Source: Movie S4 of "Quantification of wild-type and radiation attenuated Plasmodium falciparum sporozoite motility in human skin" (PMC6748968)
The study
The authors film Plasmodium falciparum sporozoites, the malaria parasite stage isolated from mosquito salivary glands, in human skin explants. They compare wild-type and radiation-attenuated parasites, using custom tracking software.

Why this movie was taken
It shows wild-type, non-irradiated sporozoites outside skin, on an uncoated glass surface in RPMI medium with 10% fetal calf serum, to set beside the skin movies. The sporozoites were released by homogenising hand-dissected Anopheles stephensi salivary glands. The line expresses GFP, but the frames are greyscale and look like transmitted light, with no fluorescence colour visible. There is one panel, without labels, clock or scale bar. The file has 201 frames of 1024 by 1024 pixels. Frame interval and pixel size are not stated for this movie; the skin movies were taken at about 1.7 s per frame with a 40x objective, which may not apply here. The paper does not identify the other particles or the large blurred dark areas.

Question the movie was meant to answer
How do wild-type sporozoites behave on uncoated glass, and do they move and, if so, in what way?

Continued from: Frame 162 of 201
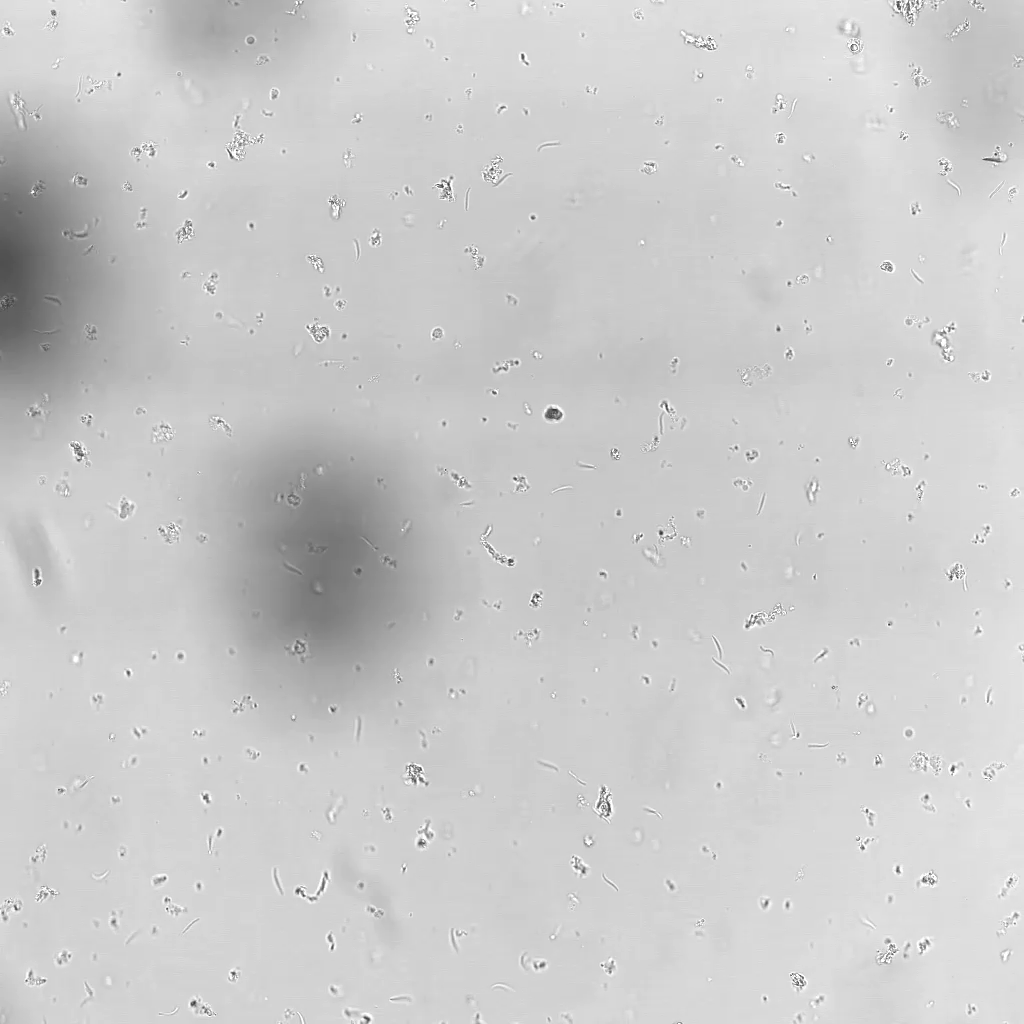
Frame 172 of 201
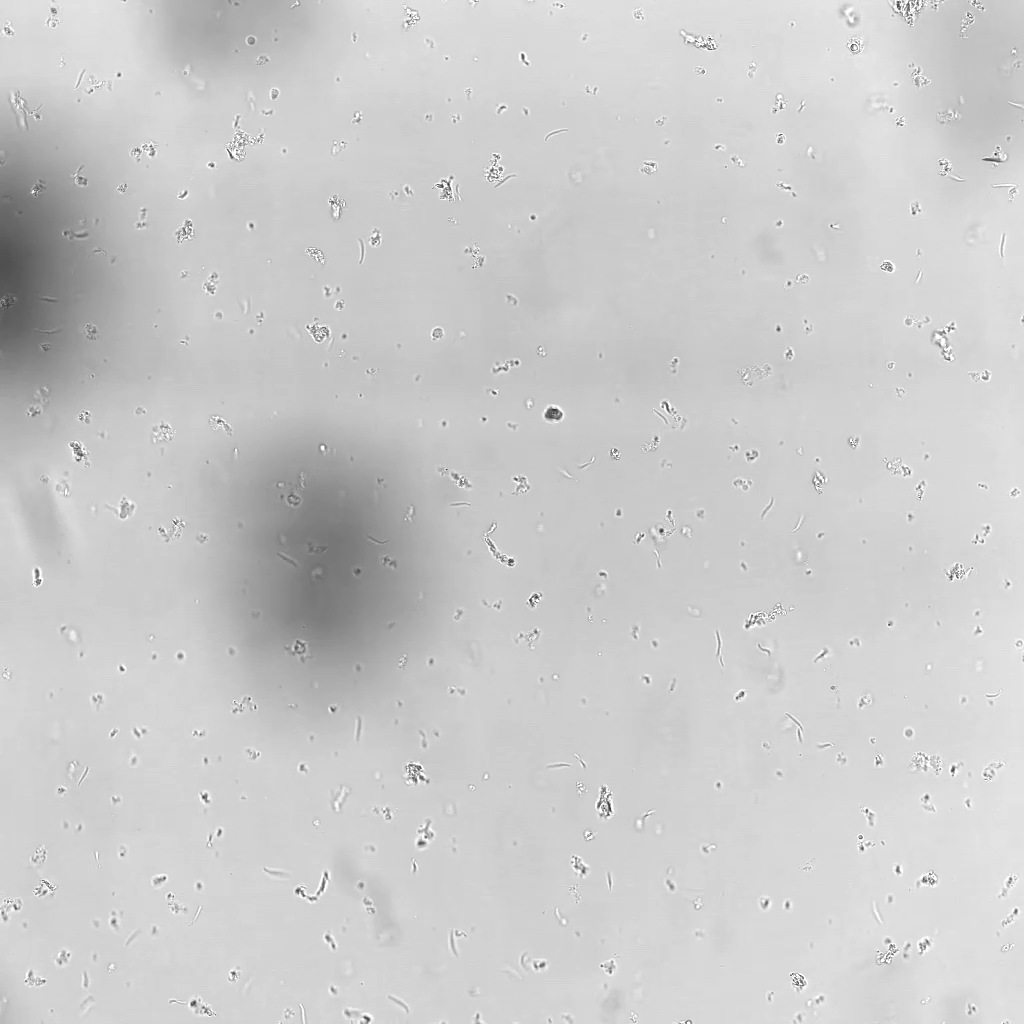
The sporozoites are still turning without gliding, and the parasite beside the curved debris shows this most clearly. After staying near upright for several intervals, it swings steadily almost to level, its centre moving less than half a body length. An adhesion holding it along its length would have prevented that turn, so its earlier steadiness was not evidence of firm attachment.

In the large shadow, the parasite away from the dark particle steepens, then leans back late in the interval. The other flattens while regaining a bow, probably turning and rolling together. Left of the shadow's lower edge, another first becomes shallower, then reverses toward upright. These reversals still fit thermal rotation best, with weak flexing possible.

Several loose parasites also shift the same way by up to about half a body length, and a blurred particle moves farther, so the weak current probably continues. The upright parasite below the shadow remains fixed against it, without propelling itself.

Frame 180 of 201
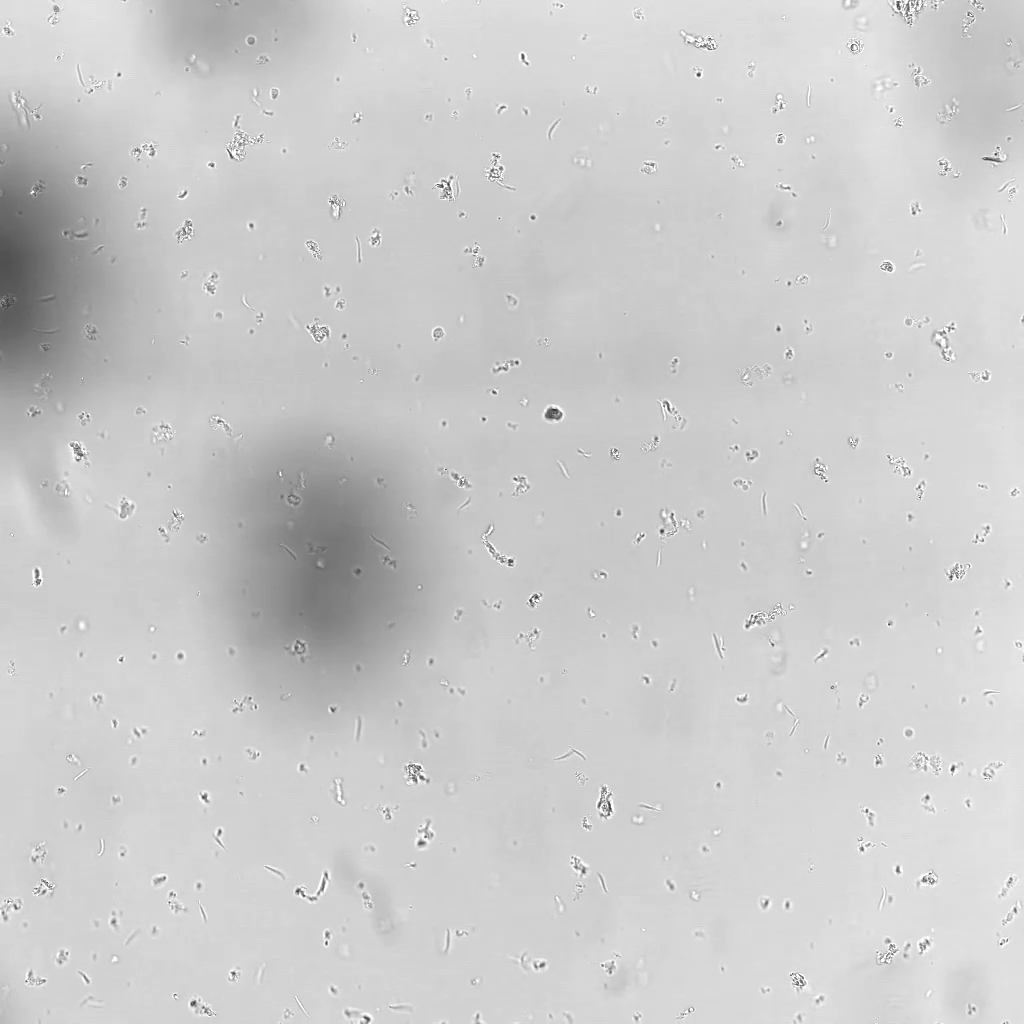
The sporozoites still turn without building traction, and the pair below the dark cell again shows their independence. The lower member goes from shallow to steep, while the upper tips from leaning one way to leaning gently the other. To their right, one parasite turns from diagonal to upright with little travel. Left of the shadow's lower edge, another first becomes more upright, then leans over and keeps levelling. Within the shadow, the parasite away from the dark particle steepens, flattens and steepens again. Such unequal, reversing turns continue to favour thermal rotation over circling.

Far below the dark cell, what looked like one long, sinuous body now shows two close strands, so it was probably two overlapping parasites; an apparent bend need not be active flexing. Many loose parasites also shift slightly the same way, whatever their heading, so the weak current probably continues. The upright parasite below the shadow remains fixed against it, still without gliding.

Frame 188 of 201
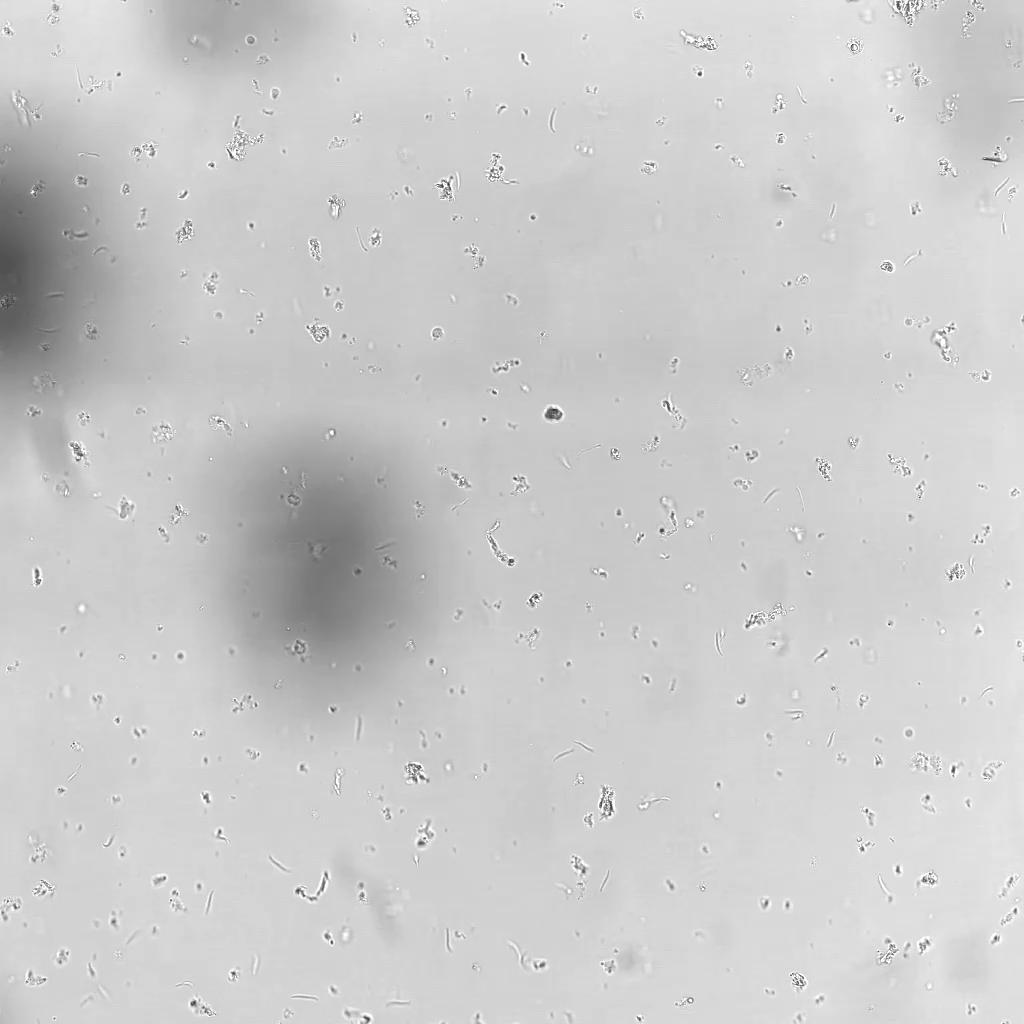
The sporozoites continue to turn without gliding, each at its own pace, as expected of loose bodies near the glass. Inside the large shadow, the right-hand of the two parasites turns quickly toward level early on, shows a bow, then tilts the other way. The left-hand one also levels early, but tips back briefly and fades. Its loss of contrast fits tilting out of focus. Left of the shadow's lower edge, another flattens partway through, then steepens again.

Far below the dark cell, two bodies that met end to end now lie slightly apart, which supports reading joined shapes as neighbouring parasites rather than one flexing cell.

Many loose sporozoites also shift the same way by about a fifth of a body length, whatever their heading, and blurred material at the left edge moves farther, so the weak current persists. The upright parasite below the shadow resists it, still attached without visible propulsion.

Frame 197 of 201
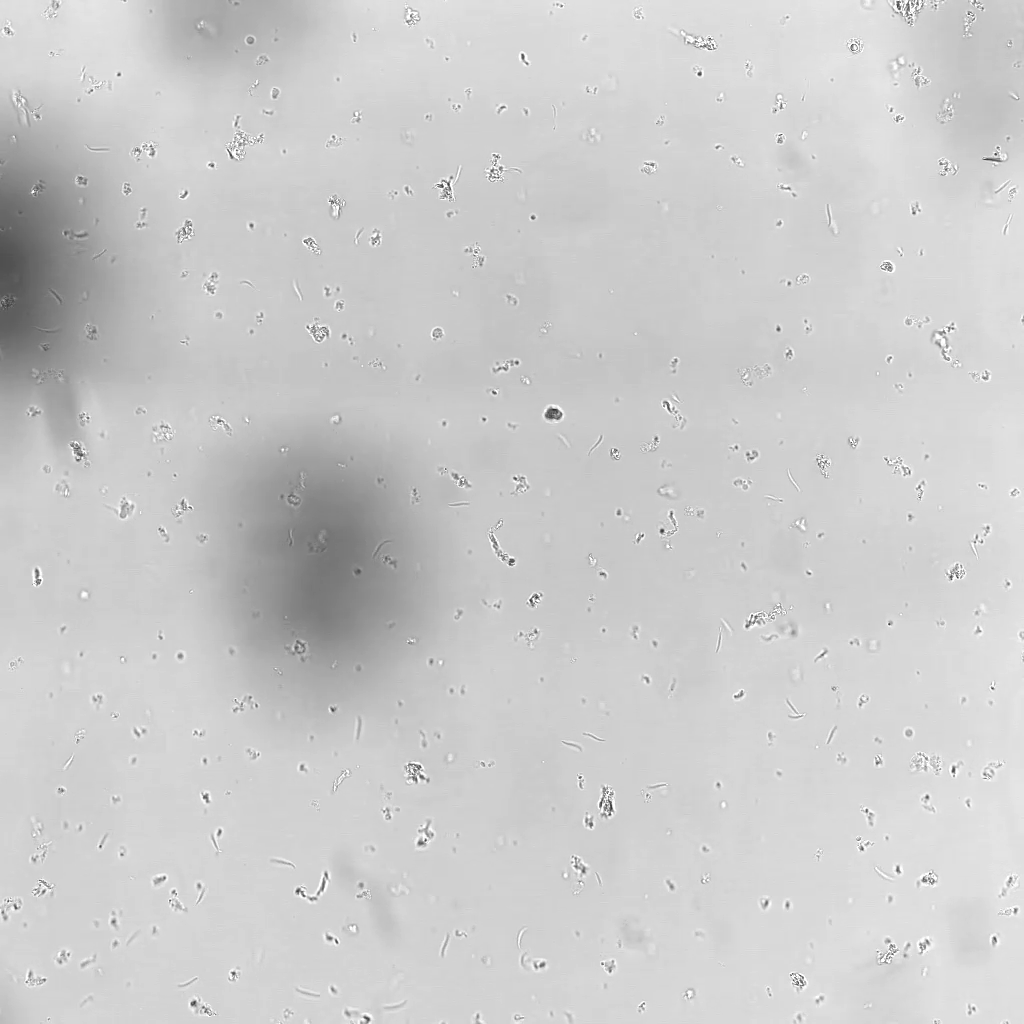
Nearly at the movie's end, the sporozoites are still rotating and rolling without gliding. The clearest roll is above the dark shadow at the left edge, where a crescent arched upward becomes straight, then bows the opposite way while staying roughly level. Within that shadow, another holds level before turning steadily to a diagonal, its centre barely moving. Below the dark cell, one of the pair goes from shallow to steep while its neighbour keeps its heading and shifts by up to about a body length. Blurred material at the left edge moves the same way, so the weak current probably carried it.

Below the shadow, the upright parasite remains attached and still. No followed parasite turns contact with the glass into sustained travel, but that does not prove they are unable to glide: the movie cannot tell whether weak adhesion, an inactive motor or poor viability is responsible. Thermal rotation with slow drift explains most of the motion, and weak active flexing is not excluded.

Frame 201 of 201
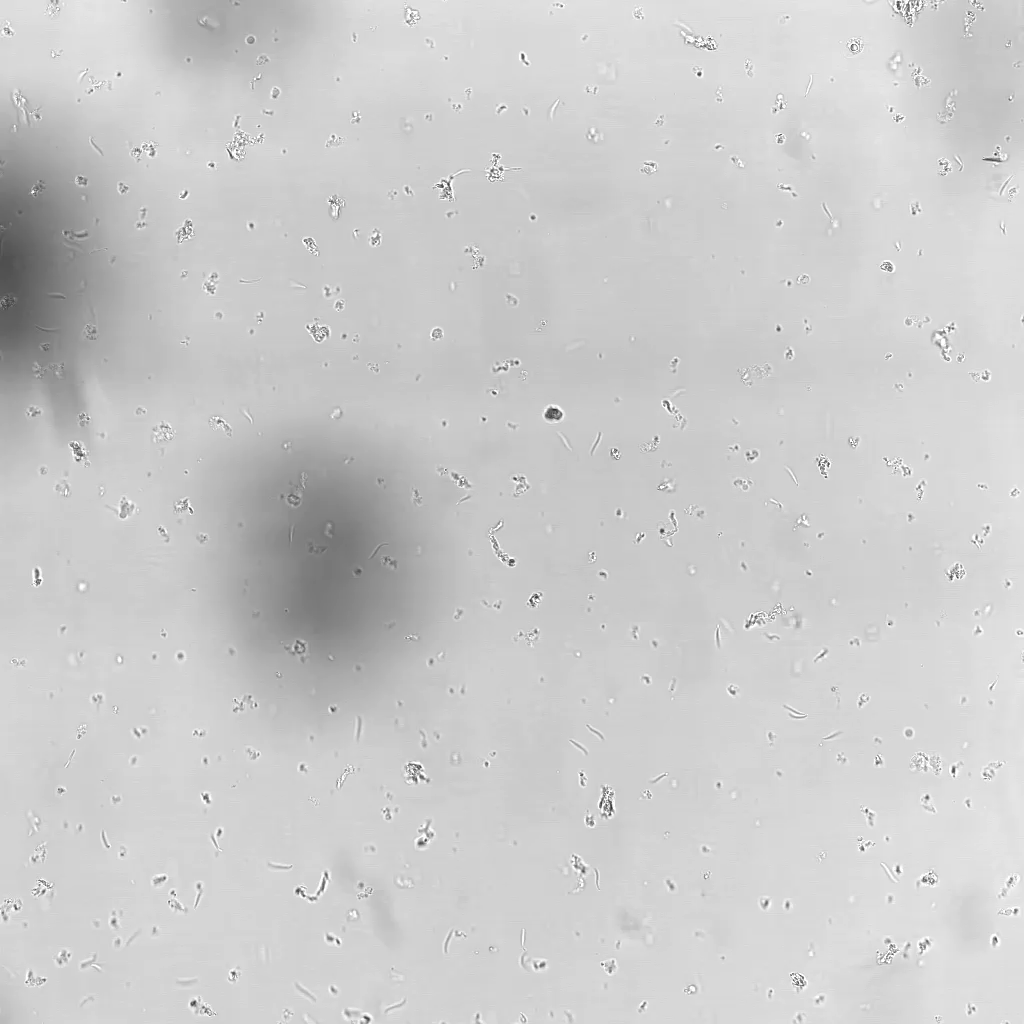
The sporozoites end the movie still turning and tilting without gliding. At the left edge, above the dark shadow, a previously level crescent swings to about 45 degrees. Midway between the two shadows, another goes from steep to nearly level, while one well below and right of the dark cell becomes shallow, their centres shifting by less than a body length. In the large shadow, the right-hand parasite straightens and steepens, then levels and bows again. A short body appearing at the shadow's upper edge lengthens as it tilts or settles into focus.

Several of these turns span roughly 40 degrees or more in four frames. A loose parasite here typically turns about 20 degrees in that time, but about one four-frame turn in twenty exceeds 40 degrees, so a few among dozens of parasites are expected. The typical turn also grows as the square root of elapsed time, as random rotation should, and roughly matches diffusion of a rod this size if frames are 1.7 s apart. These turns therefore do not require active flexing, although they do not exclude it in individual cells.

The upright parasite below the shadow has stayed fixed in every interval followed, and the one to its lower left still hangs from the same point. On uncoated glass, then, these wild-type sporozoites mostly reorient and drift, without visible sustained gliding; why traction fails is not shown.

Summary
*Plasmodium falciparum* sporozoites glide, in other work, by secreting adhesins at the front, drawing them rearward with actin and myosin, and releasing them. On flat glass this usually produces circles, though some parasites float, stay fixed, or wave about one attached end (PMC12884444). Here most stayed loose near uncoated glass and never turned contact into travel.

At frame 1 they lay scattered among probable salivary gland debris. Throughout, followed parasites pivoted, reversed, rolled about their long axes and tilted through focus. A weak current carried loose material one way from the first frames to the last, at about half a body length per 25–30 frames near the glass and several times faster for blurred material above it: the upper member of the pair below the dark cell moved about one body length between frames 1 and 65 and two more by frame 201, whatever its heading. More parasites were in focus in later frames, probably as they settled. Two kinds of attachment resisted the current. The upright parasite below the large shadow held its position and angle throughout, and another, below and to the left of the shadow, stayed pinned by one end beside a dark particle while its free end swung. Thermal motion and slow flow probably explain most of the rest, although weak active flexing is not excluded. Elapsed time is unknown.

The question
The movie answers this partly. It shows clearly how they move: most wild-type sporozoites followed on uncoated glass turn, roll, tilt and drift, a few stay fixed, and at least one pivots about one end. No followed parasite shows sustained gliding or circling. Parasites that advance in the study's wild-type skin movie move about ten times farther along their own axis than across it from frame to frame; loose parasites here, after allowing for drift, move only about 1.3 times farther, as randomly moving rods do. Their turns grow as the square root of elapsed frames, with no tendency to continue one way. The turn through about a right angle by frame 120, with almost no travel, the reversals around frames 85–109 and 162–180, and the roll by frame 197 show this best. The upright parasite is unchanged in frames 1, 65, 120, 162 and 201. The movie does not show whether any turning is active, or whether poor adhesion, an inactive motor or low viability prevents gliding. Without frame interval or scale, speeds cannot be measured.

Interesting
First, attachment differs between individuals. The upright parasite and two faint rods near the lower left edge keep their place from frame 1 to 201. They could be dead and stuck, or alive without working motors. I am confident they are fixed, not why. A viability dye and reflection interference imaging would help, followed by transfer to coated glass.

Second, one parasite below and to the left of the large shadow hangs by one end for all 201 frames. Its free end swings widely in the first 30 frames, holds nearly still from about frame 41 to 85, then swings again. I am confident of the tether. Whether this is active waving, which would show a living parasite with one adhesion but not the second that gliding is thought to need (PMC8557484), or passive swinging is a guess. Imaging with known timing, with and without cytochalasin D, would tell.

Third, some debris stays put after landing, such as a clump below the large shadow from frame 120, while nearby sporozoites remain mobile. Their surface coat, or serum protein on the glass, may limit sticking. The contrast is moderately certain, the cause a guess. Compare serum-free, albumin and antibody-coated glass, measuring detachment under controlled flow.

